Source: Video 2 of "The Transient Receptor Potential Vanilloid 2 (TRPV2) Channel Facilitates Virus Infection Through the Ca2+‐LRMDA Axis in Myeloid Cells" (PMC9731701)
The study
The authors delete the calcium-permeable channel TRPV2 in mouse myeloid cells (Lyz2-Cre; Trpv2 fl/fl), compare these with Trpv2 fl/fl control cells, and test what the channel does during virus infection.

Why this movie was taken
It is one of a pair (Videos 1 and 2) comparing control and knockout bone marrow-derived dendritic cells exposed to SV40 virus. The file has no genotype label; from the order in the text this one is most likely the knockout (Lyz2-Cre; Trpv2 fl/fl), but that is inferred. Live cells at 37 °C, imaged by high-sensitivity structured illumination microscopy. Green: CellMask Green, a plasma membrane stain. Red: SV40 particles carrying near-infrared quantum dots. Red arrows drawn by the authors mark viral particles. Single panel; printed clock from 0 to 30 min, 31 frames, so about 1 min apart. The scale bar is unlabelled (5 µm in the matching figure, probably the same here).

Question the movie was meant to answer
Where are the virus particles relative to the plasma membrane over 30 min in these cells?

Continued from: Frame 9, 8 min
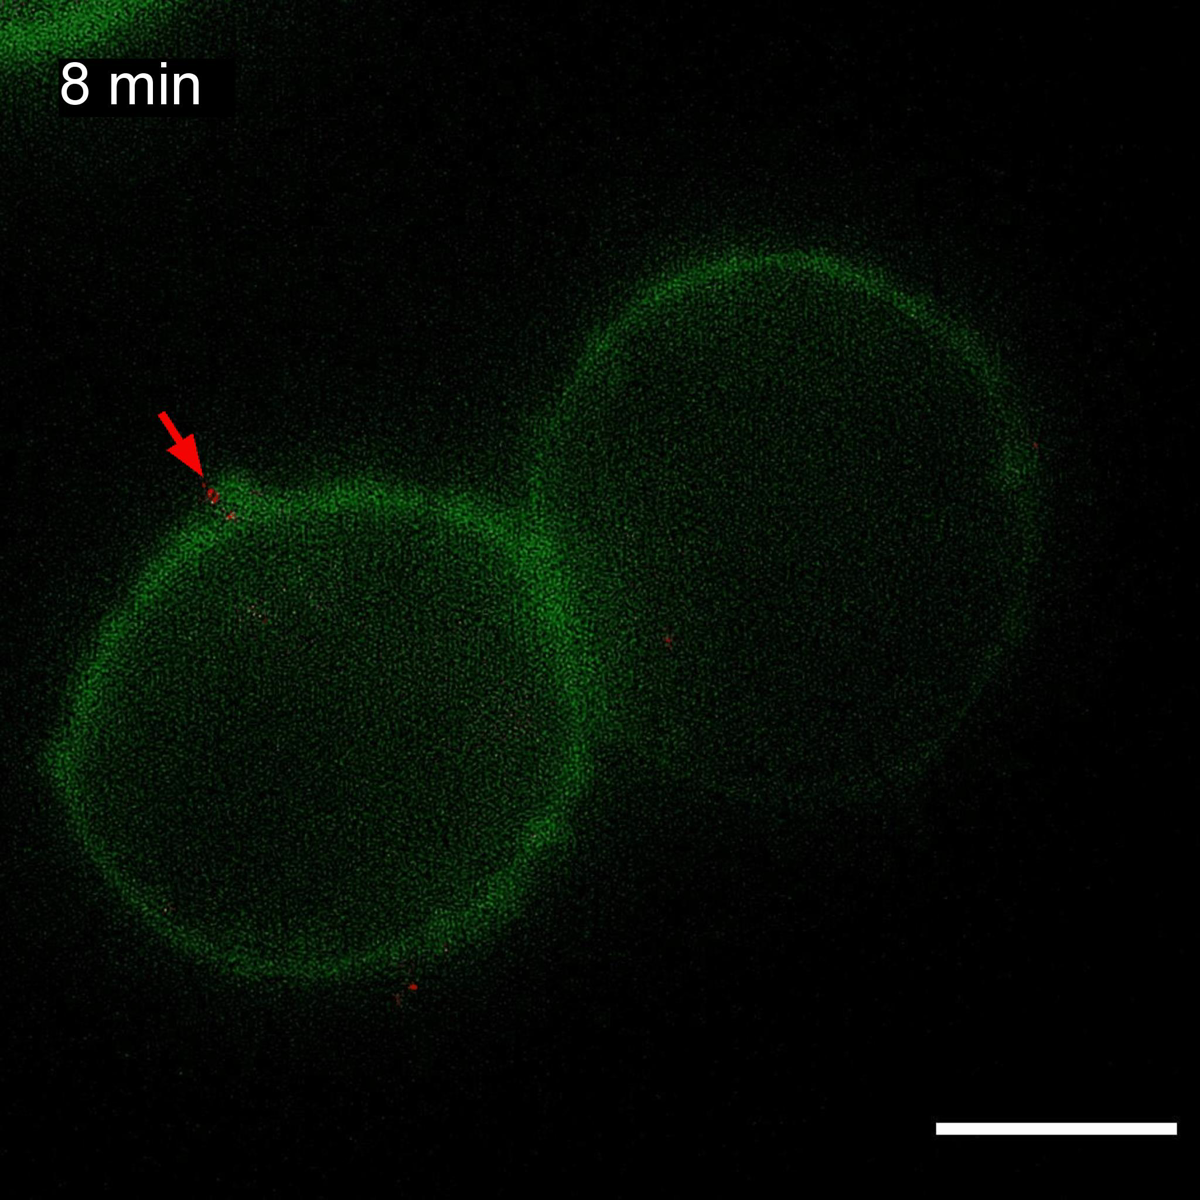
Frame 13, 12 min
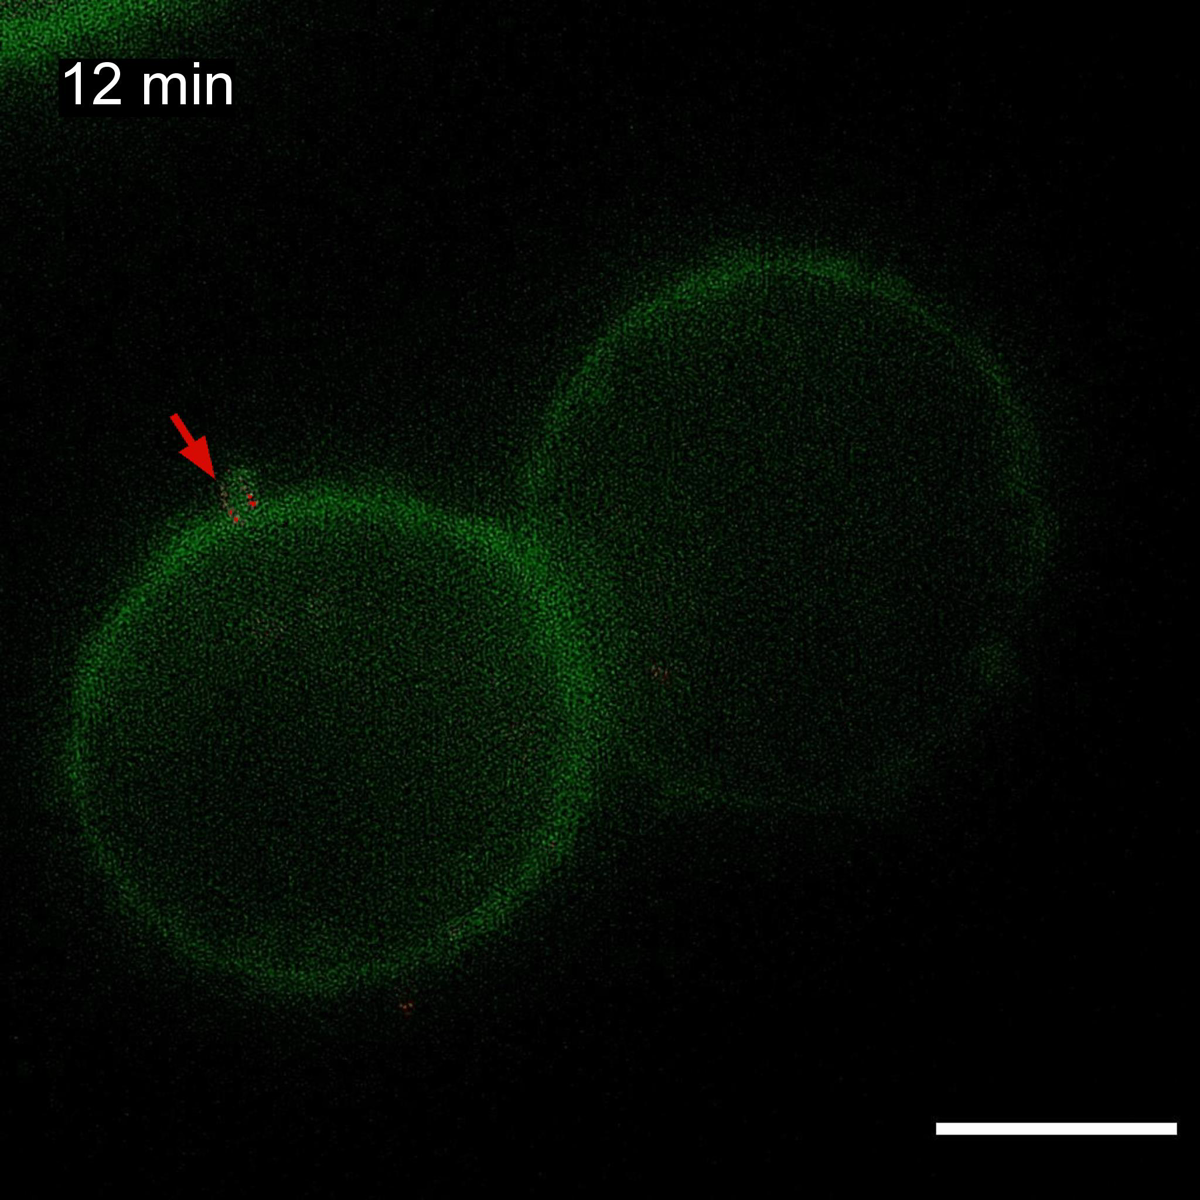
The lower cell still holds the arrowed SV40 outside its main outline, while the projection beneath it rounds into a small lobe. At 9–10 min one virus cluster lies at the lobe's tip and one at its base, about 0.9 µm apart. By 11–12 min the outer cluster lies on the lobe's other flank, about 0.5 µm from the basal one, with weaker virus signal along the lobe's edge. The virions are probably riding mobile or rotating membrane, though blinking could make different particles appear to be one moving.

The rounded, dimmer-centred lobe now favours a bleb or attached vesicle over my earlier ruffle reading. A cup closing around virus is possible, but no closure or passage into the cell body is visible.

On the opposite flank, the weaker virus signal that sat at the membrane's outer edge until 7 min moves into the CellMask band, reaching its midline, about 0.4 µm in, by 12 min. This could be an early inward step such as a pit, or membrane shifting and tilting over bound virus.

The other bumps on this cell flatten, so wider cortical activity has eased. Its weak internal signal persists about 2 µm down, with a second beside it. The neighbour's virus signal wanders back and forth by about 0.5–0.8 µm, favouring confined motion or drift over directed transport.

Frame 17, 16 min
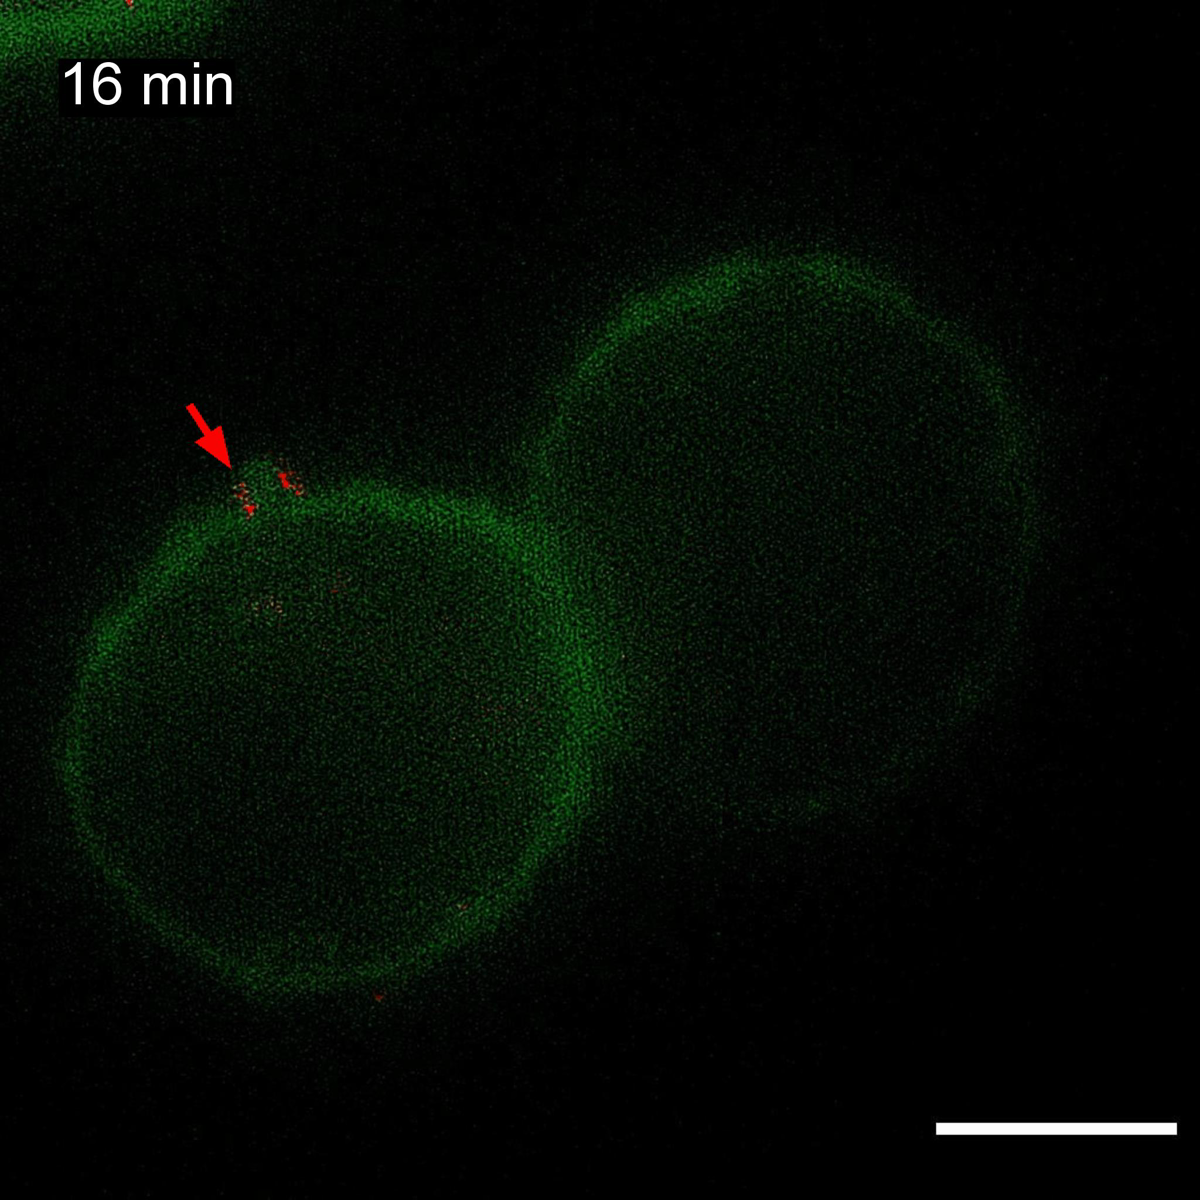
The lower cell still holds the arrowed SV40 outside its main outline, with virus now on both flanks of the lobe. One cluster stays at the lobe's near base throughout, suggesting stable attachment at its neck. Signal on the far flank is faint at 13 min, reappears at 15 min and is strong by 16 min, about 1 µm from the basal cluster. CellMask traces a slightly broader dome between them, which fits virions on the outer surface of a bleb or attached vesicle better than a cup closing around virus.

The virus signal that was mid-band on the opposite flank reaches the inner side of the CellMask band by 14–16 min, nearly 0.7 µm inside the outer membrane edge. It is the clearest uptake candidate so far because its path from outside can be followed. The tethered particle nearby, still outside, also comes about 0.4 µm closer to the membrane, so a shift or tilt of the cell may explain part of the movement.

The weak internal signals persist about 2 µm below the rim and brighten at 16 min, with no traced path from the lobe. Because the lobe clusters brighten too while the neighbour's virus, bright at 13–14 min, disappears, a small focus change or blinking is more likely than a burst of uptake.

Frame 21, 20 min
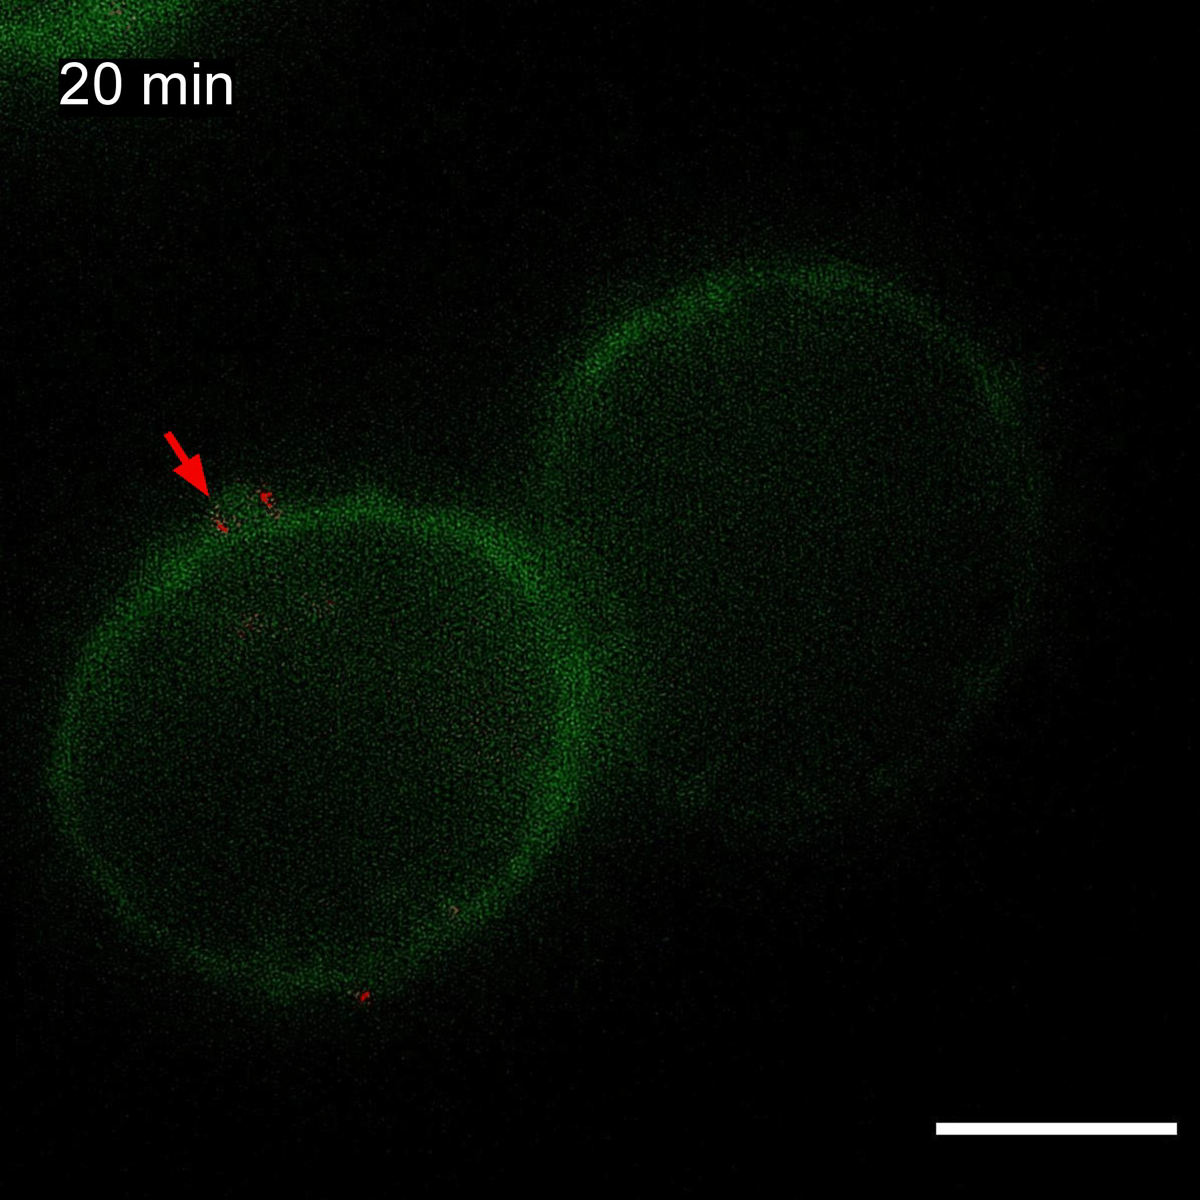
The lower cell still holds the arrowed SV40 at its surface, and virus and membrane now move as one unit. Both clusters shift about 0.6 µm while the nearby rim sinks by about 0.5 µm. They stay 1.0–1.1 µm apart on opposite flanks of the lobe, which fits separate groups of virions anchored to the lobe. The lobe keeps nearly the same height, so it is not clearly retracting, and neither cluster passes inside the rim. A bump beside it at 17 min vanishes by 18 min, suggesting brief cortical activity.

The weak internal signals shift about 0.5 µm in the same direction and stay roughly 2 µm below the rim, showing no directed transport. On the opposite flank, the uptake candidate stays on the inner side of the membrane band without moving into the cytoplasm, as a deep pit, a vesicle still beneath the membrane or virus on sloping membrane might. The particle outside it brightens at the membrane's outer margin, probably attached.

SV40 uptake is often slow in other cells, so surface retention at 20 min cannot alone show that TRPV2 loss blocks entry; the control comparison is needed.

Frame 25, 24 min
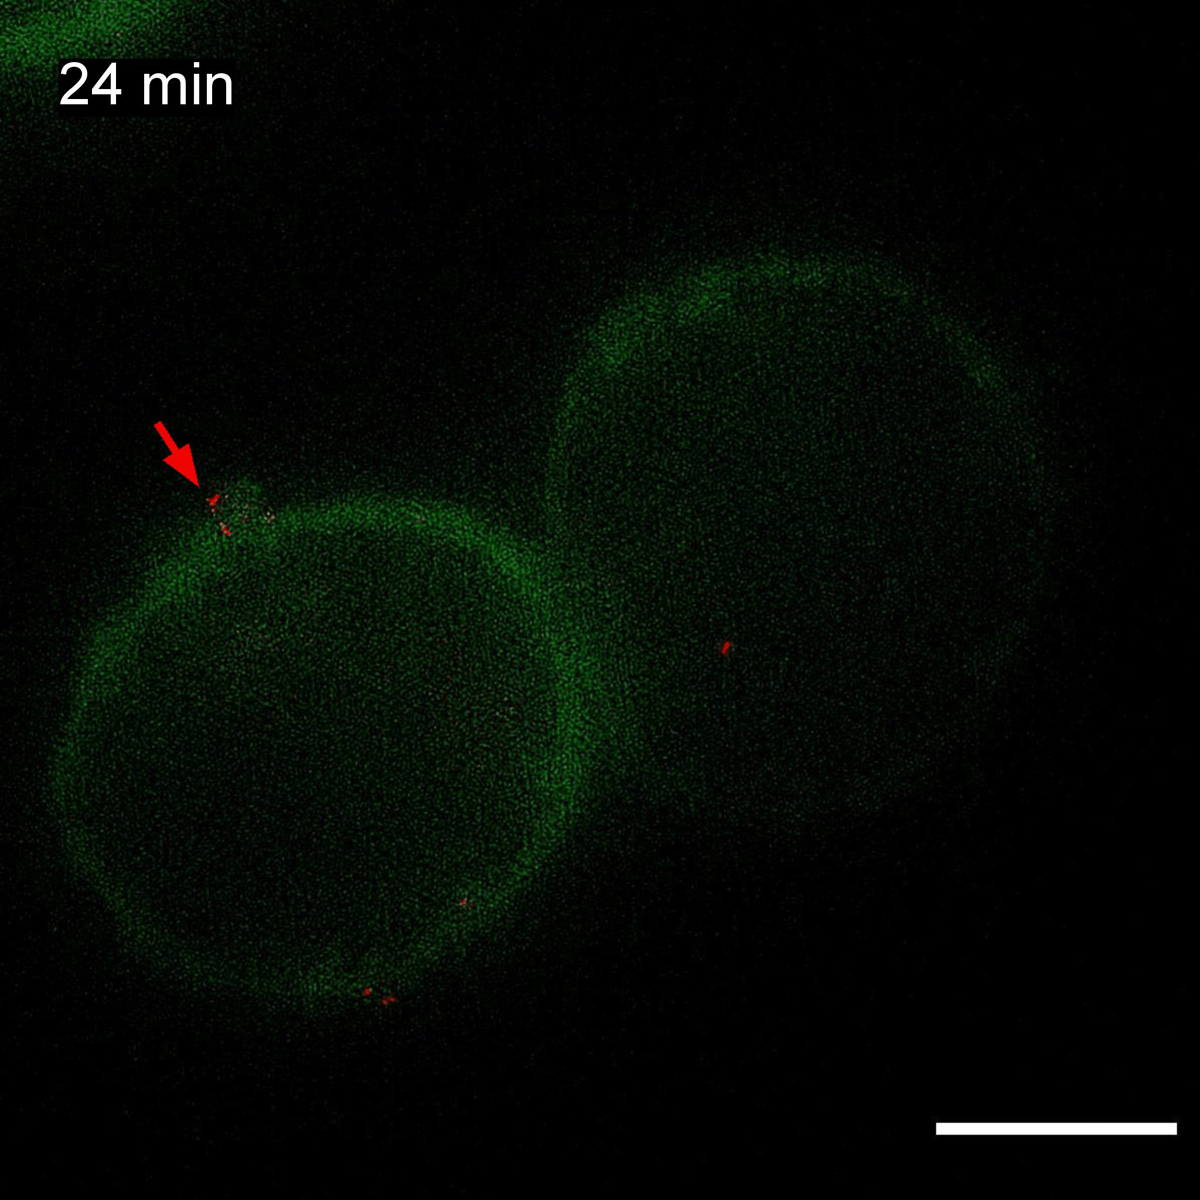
The lower cell still holds the arrowed SV40 outside its main outline, but the virus is now concentrated on one flank of the lobe. At 21 min the far-flank signal weakens as the basal signal spreads. By 22–24 min it resolves into two clusters about 0.6 µm apart, running from base to upper flank. Virions may have slid along mobile membrane, or the lobe may have rotated; a faint signal remaining on the far side means blinking could also contribute. The lobe stays distinctly rounded. Another small virus signal appears on the rim between the lobe and the neighbour at 23–24 min, again at the membrane.

Across this cell, the peripheral particle separates into two signals about 0.45 µm apart, probably multiple virions. The uptake candidate nearby brightens but stays 0.55–0.7 µm inside the outer membrane edge, still overlapping the band's inner side, so it has not visibly detached; sloping membrane could look similar. The weak deeper signal dims at 24 min without directed movement.

The neighbour's virus signal reappears at 22–23 min, then lies about 1.3 µm deeper within its outline at 24 min: vesicle transport, movement on out-of-plane membrane, or a different particle.

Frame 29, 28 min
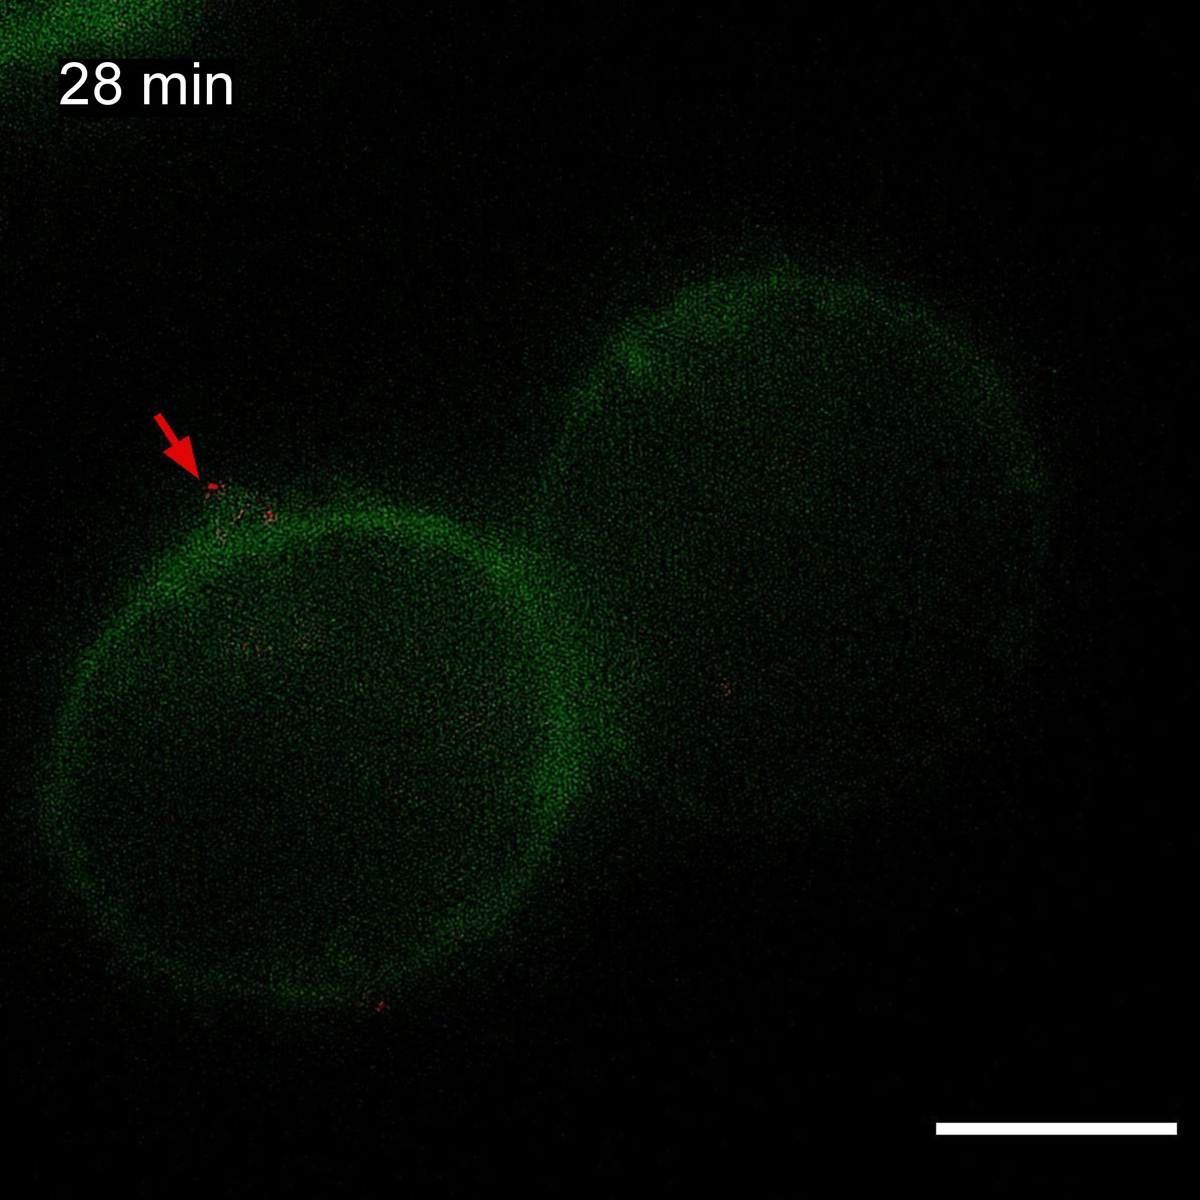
The lower cell still holds the arrowed SV40 outside its main outline, with virions now spread around the lobe. At 25 min the signal pools near the base. By 26–27 min it resolves into three sites (outer flank, near base, far flank), with weaker signal along the top. At 28 min the outer and far-flank sites dominate, about 1.3 µm apart. This pattern fits several virion groups decorating a bleb or attached vesicle and brightening in turn through blinking or tilt, so the sliding I suggested earlier is less needed. None passes inside the rim.

The uptake candidate on the opposite flank is still bright on the inner side of the membrane at 25 min, then dims and lies back near the middle of the band at 26–28 min. That return toward the surface weakens internalisation and favours virus held in or on a shifting membrane fold. The peripheral virus nearby stays at the margin. The weak deep signals persist about 2.1–2.4 µm below the rim, so their earlier dimming was flicker.

The neighbour gathers CellMask into a compact shoulder spot, probably a membrane fold, with no virus there. Its internal virus signal flickers and drifts about 0.8 µm, which cannot establish transport.

